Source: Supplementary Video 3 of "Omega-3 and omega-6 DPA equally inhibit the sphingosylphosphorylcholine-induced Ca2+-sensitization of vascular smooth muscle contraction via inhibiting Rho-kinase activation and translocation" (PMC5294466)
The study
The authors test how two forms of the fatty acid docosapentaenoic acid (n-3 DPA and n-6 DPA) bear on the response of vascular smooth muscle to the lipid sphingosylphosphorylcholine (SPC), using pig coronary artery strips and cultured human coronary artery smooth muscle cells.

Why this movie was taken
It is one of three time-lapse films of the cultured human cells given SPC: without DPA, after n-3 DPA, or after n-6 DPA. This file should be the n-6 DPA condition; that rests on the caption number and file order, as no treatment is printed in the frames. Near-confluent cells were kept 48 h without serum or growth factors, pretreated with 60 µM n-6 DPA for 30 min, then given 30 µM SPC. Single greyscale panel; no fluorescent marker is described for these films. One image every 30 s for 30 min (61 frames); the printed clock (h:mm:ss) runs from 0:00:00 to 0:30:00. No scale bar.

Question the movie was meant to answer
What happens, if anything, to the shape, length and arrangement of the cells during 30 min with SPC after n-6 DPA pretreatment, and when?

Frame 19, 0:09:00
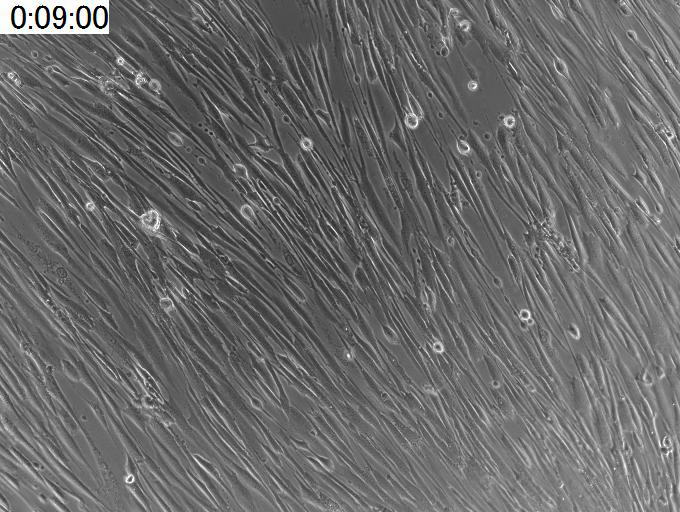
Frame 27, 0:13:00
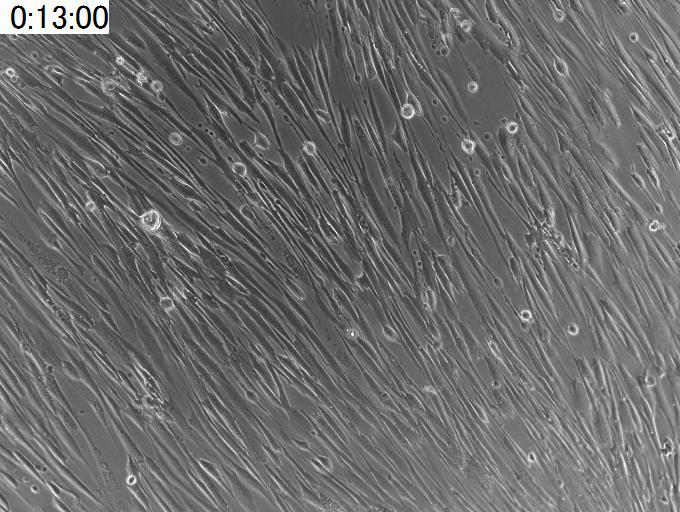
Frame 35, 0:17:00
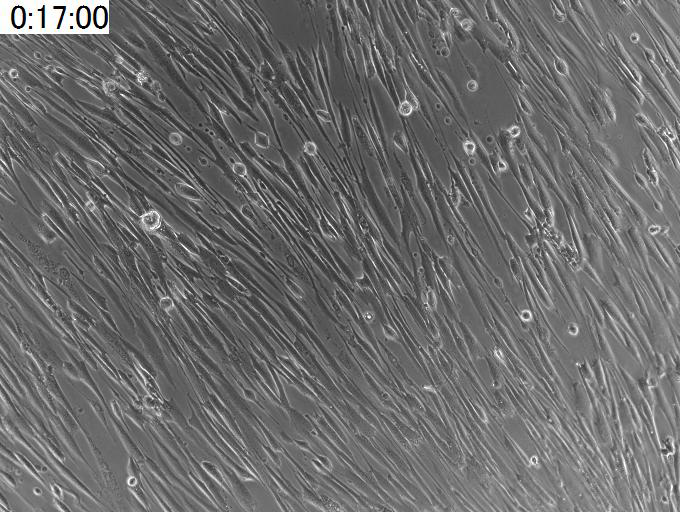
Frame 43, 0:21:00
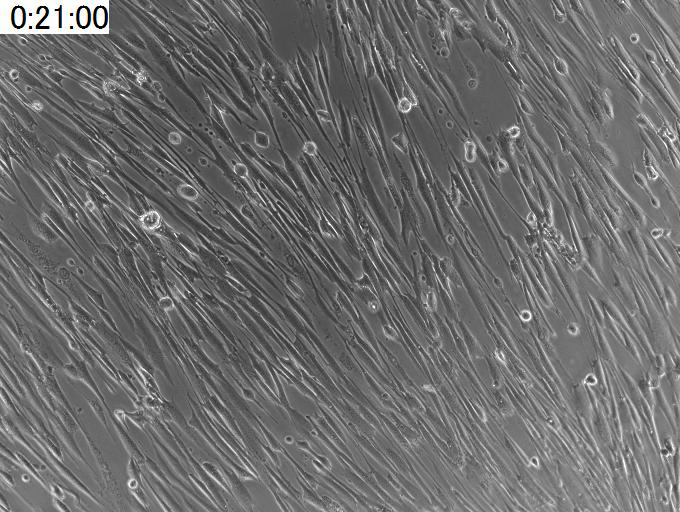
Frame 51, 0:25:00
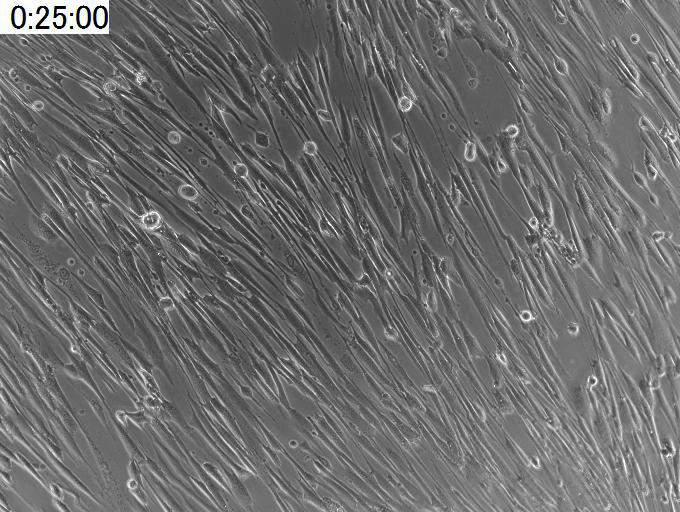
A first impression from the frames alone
Contracted cells abruptly lose their bright rim but keep their outline and place. Seen: compact bright bodies turn dim, dark or granular, some within one or two frames, without floating away, respreading or changing outline. Neighbouring balls stay bright. Inference: the membrane may have failed after contraction, so contents leaked and refraction fell. This would be a second, possibly lytic, outcome of SPC that the contraction question does not cover. It also removes bright bodies from any rounded-cell count, so a plateau in that count could hide continued recruitment. Collapse or flattening without lysis remains possible.

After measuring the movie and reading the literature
A few rounded muscle cells suddenly go dim
In the film assigned to n-6 DPA, five compact bodies out of about 63 tracked bright rings lost roughly a third to a half of their bright outline, most of it in one 30-second step, and left dim remnants in place; membrane failure would explain this, but no dye was used to test it.

Neither lysis nor its cause can be tested in these films: there is no membrane dye, no focus stack, no film without SPC and no repeat field. What can be tested is whether compact bodies really go dim.

A few do. In the film assigned to n-6 DPA, five of about 63 tracked bright rings dimmed abruptly and left a remnant in place. The bright ring of the ball below centre fell from 100.6 to 46.2 between frames 21 and 22, that of the clearing ball from 55.0 to 29.5 between frames 36 and 37, and that of an upper-left ball the reader missed from 61.9 to 29.0 between frames 34 and 35. The swollen tip lost less, and a fifth body near the top was judged mainly by eye. Two control balls and the whole image showed no matching change. Part of the first description fails. The diamond-shaped cell darkened over about seven minutes, some remnants shrank or lost part of their ring, and the clearing ball was already fading.

The best reading for these five bodies is membrane failure with loss of soluble contents. Phase imaging with propidium iodide has shown a steep loss of cell mass at rupture (PMC6994697). Here that is inference, since flattening or a tilt of one body could look alike.

The link to SPC is weaker. Three of the five bodies arose beside granular debris already present at frame 1. The SPC-alone film has by far the most contraction, yet one clear case in about 292 ring tracks, and that body was round from the start. The n-3 DPA film had none in 64. Artificial 60% dimming was recovered in 37 to 40 of 40 trials per film, so scarcity elsewhere is not simple blindness, although moving and clumped cells were outside the test. The excess in the n-6 film may reflect the fatty acid, the dish or chance. Nor do the ring counts support a hidden wave of recruitment: they kept rising to frame 41, after most of the losses.

The paper does not report the dimming in its text, Fig. 4, Fig. 5 or supplement. A later paper on the same cell type and SPC dose states that stimulated cells do not relax and go on to die (PMC9857160). What remains new is small: sudden in-place dimming of five bodies in one film. It is a caution when counting rounded cells. Dye exclusion with SPC-free and DPA-alone films would settle it.

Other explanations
- Local tilt, detachment or height change of one body (about 17%). For: 1-3 px shifts at the step; ring closure lost in some. Against: remnants stay sharp and in place for many frames. Not testable without a z-stack.
- Fast flattening or collapse without lysis (about 15%). For: the halo depends on height; some bodies shrink; it fits the slow diamond. Against: no gain in area and no new lamella seen.
- Global focus, lamp, splicing or compression artefact (under 4%). Against: a check and steady neighbours. Blocky compression does spoil an edge object at (558,14), which was not counted.
- Body swept away, remnant unrelated (about 4%). Against: the remnant is at the same place in the next frame.
- On the trigger, a separate question: bodies already dying or blebbing before SPC acted, about 40-50%. For: debris at frame 1 in three of five, small ring radii of about 4-5 px, the pre-round body in Video 1. Against: the ball below centre formed from a spindle-like process between about f10 and f15.

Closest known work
- PMC9857160 (opened in passages), nearest in system: same cell type and 30 µM SPC. It states that SPC-stimulated cells 'do not relax again, leading to cell death'. Same: death after SPC contraction. Different: a background statement; no time-lapse of sudden dimming in the passages read, and no DPA.
- PMC6994697 (opened in passages), nearest in event: steep loss of optical mass at membrane rupture, checked with PI and caspase. Different: prostate cell lines, drugs, 24-48 h, quantitative phase.
- PMC10801962 (opened in passages): SPC time-lapse with paxillin knockdown; short or round cells; no lysis in the passages found.
- PMC5439731 and PMC9678304 (title and abstract only): related lysosphingolipids disturb membranes or permeabilise lysosomes. Different lipids and cells.
Left as new: only that sudden in-place dimming is visible within 30 min in a few bodies of this film.

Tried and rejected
- Two brightness-loss detectors and a patch-correlation detector were dominated by moving cells; their counts were not used.
- A fixed-window percentile trace understated the ball-below-centre step because the ball moves; it did show the clearing ball's step (55 to 24). Replaced by re-centred rings.
- Of 13 automatic candidates in this film, five were accepted. Rejected or left open: cells that moved or turned, a floating bright dot near (366,315), a compressed edge object (558,14), one slow fade (120,60), two uncertain hits. Of 17 in Video 1, one was accepted; the rest moved, merged or changed shape.
- A check was aimed at the wrong place for (91,206), so that hit stays unverified.
- That dimming hides continued recruitment is not supported: ring counts were 4, 22, 25, 30, 38, 36, 31 at frames 1, 11, 21, 31, 41, 51, 61. Five losses could supply part of the late fall from 38 to 31, but most occurred by f37, when the count was still rising.

